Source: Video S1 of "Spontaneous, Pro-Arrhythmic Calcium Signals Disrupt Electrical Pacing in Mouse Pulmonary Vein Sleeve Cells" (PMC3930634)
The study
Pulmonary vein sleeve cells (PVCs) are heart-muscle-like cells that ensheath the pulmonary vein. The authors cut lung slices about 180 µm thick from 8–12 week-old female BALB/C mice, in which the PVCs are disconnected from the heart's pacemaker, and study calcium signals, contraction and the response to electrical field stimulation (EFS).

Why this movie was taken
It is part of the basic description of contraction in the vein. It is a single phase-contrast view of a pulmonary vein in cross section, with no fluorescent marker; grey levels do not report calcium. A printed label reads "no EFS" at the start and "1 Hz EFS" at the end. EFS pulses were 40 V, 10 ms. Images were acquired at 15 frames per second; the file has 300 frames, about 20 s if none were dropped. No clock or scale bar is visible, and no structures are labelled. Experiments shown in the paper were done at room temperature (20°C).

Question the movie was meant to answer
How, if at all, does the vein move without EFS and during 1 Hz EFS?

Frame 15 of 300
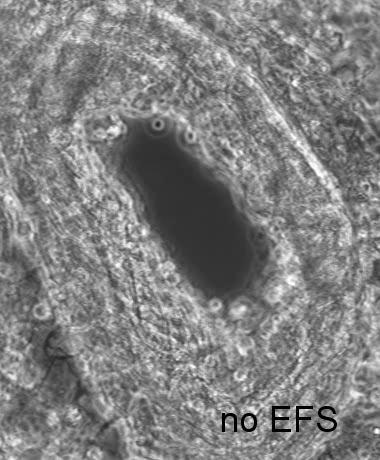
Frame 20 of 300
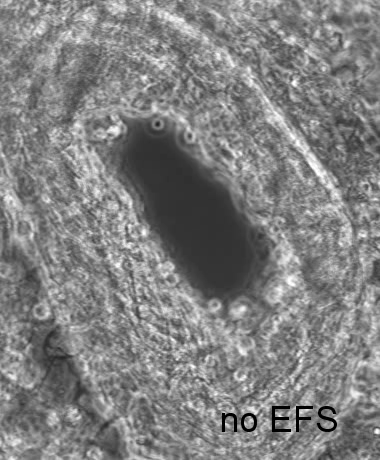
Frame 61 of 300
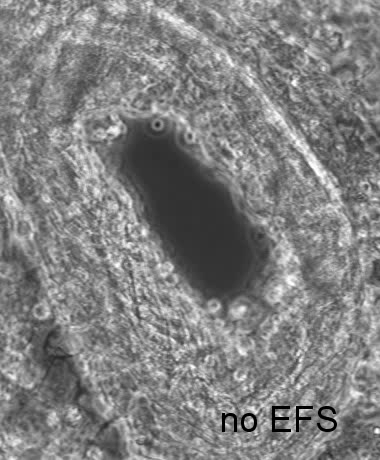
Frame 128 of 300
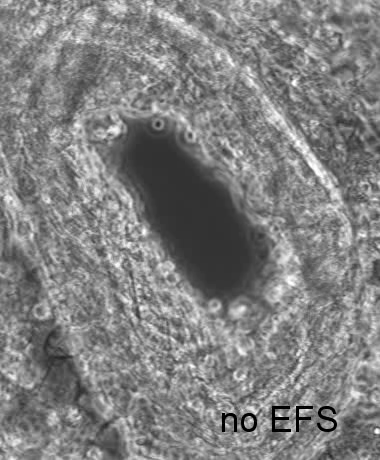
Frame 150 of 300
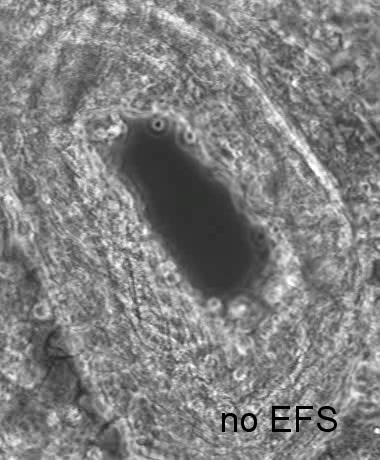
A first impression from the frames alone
Different parts of the sleeve may run separate slow rhythms rather than one failing beat. The unpaced kymograph is not flat: inner bands of the lower wall show small reversible undulations, roughly near frames 20, 45, 80, 110 and 135–140 by eye. Only some match the upper-end events in the notes (25, 55, 78, 97, 119, 141), and when one part moves inward another is often pushed outward. This fits several local PVC groups, each with its own timing and too weakly coupled to entrain the others. PVCs are thought to be joined by gap junctions, so the failure to spread needs explaining. Release that does not reach action potential threshold is one inferred answer.

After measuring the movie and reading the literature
Unpaced vein wall twitches in loosely linked patches
Without electrical pacing, the muscle around this one mouse lung vein twitches irregularly in several patches that are mostly out of step, with some shared movement, and pacing makes them move together; the authors already report this.

Against the reader first: no rhythm is shown, the patches are not fully independent, and their coupling cannot be tested in a phase-contrast movie. What survives is that the unpaced wall moves mostly out of step, and the authors already say that.

The motion is real. Before stimulation, 9 of 9 wall regions move with an SD of 0.20-0.55 px while nearby lung tissue moves 0.02-0.07 px. The reader's event frames hold: 4 of 5 in the lower wall and 6 of 6 at the upper end.

At 12 sites round the lumen there were 66 unpaced events. Neighbouring sites often coincide, but only 5 of 54 non-adjacent pairs do so beyond chance, against 34 of 54 when the same vein is paced. With any time lag allowed, correlation falls from 0.84 at 15 degrees of the ring to noise by about 45 degrees, while a simulated circulating wave keeps 0.97. One source with fixed lags is therefore rejected. My earlier argument from the number of motion modes (7.8 unpaced, 1.35 paced) was too strong: a wave taking 60 frames would also give about 7.

Three results cut the other way. Much of the ring sometimes moves inward together, about 70% at frame 138, more than independent sectors would give (p 0.004); the excess weakens to p 0.076 in the strictest detrended test. Timing is irregular (interval CV 0.33), and 0 of 7 regions beat matched noise for periodicity. Strict strain detection found only 2 local shortening events, so passive pulling is part of the picture and the number of groups is unknown.

Calcium is patchy in both other movies, which show different preparations; the S3 evidence is weak because its segments are short. That makes unsynchronised calcium release the likely cause, but it is inferred for this vein. Too small a release and too weak a coupling remain equally unmeasured.

The source paper reports asynchronous ripples and uncoordinated contraction that EFS coordinates, citing this movie, and labels Fig 2E 'non-coordinated'. It shows neighbouring cells with independent calcium timing and says that several cells probably must act together to launch a propagating depolarisation. Atrial cells lack the activity. The rat pulmonary vein and trabecula papers are related, not the same. New here are only patch extent, irregularity and a weak shared component in one vein. A second vein with simultaneous calcium and voltage imaging would be needed to go further.

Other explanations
1) One beat, passively transmitted: synthetic participation ratio 1.01 against 7.8, and any-lag correlation falls to noise by about 45 degrees where a control keeps 0.97 or more. About 0.03 as sole cause.
2) One ripple travelling round the sleeve: participation ratio cannot exclude it if slow (60-frame delay gives 6.8-7.6). The any-lag test does, for a fixed waveform: far sites at noise level, and nearly all adjacent lags are zero rather than a steady progression. A wave changing shape as it goes is not excluded. About 0.05.
3) Local sources plus partial common movement (a weak beat or mechanical pull on much of the wall): supported by ring-wide inward movement at 52-54 and 136-139. About 0.7 as an addition to the main explanation.
4) Drift, focus, compression: parenchyma nearly still, SD 0.02-0.07 px. About 0.02.
5) Passive pushing creating apparent sources: partly true; mode number is not a group count. Strict areal-strain detection found only 2 events (frames 70 and 142), so local active shortening is not established event by event.

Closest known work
PMC3930634 (opened, source and nearest): same phenomenon and same movie. Left as new: only the measurements in one vein, namely patch extent (correlation lost beyond about 30-45 degrees of the ring), irregular timing, and a weak common component.
PMC5818479 (opened, passages): rat pulmonary vein cells show more spontaneous sparks and waves than atrium, with cell types in patches; no wall motion.
PMC6062622 (opened, passages): asynchronous spontaneous release in rat trabeculae that synchronises with isoproterenol and caffeine; different tissue, drugs.
PMC13351706 (not opened, search abstract only): source-sink model.

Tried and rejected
Separate rhythms: 0 of 7 regions periodic. Fully independent patches: rejected by ring-mean variance. My first argument that participation ratio excludes a travelling wave: withdrawn for slow waves, replaced by the any-lag test. Counting active sources by strain: only 2 events passed. Upper end versus lower wall as the specific proof of separate timing: coincidence 3 of 7 is at chance (p 0.41), but 7 events have little power. Lumen area: unpaced SD 0.85%, paced drop about 10%, measured differently from the authors' 0.2% and 6.3%. Not all wall pulls inward even when paced: one sector (ring 40-60) stays at -0.1 to 0.5 px.

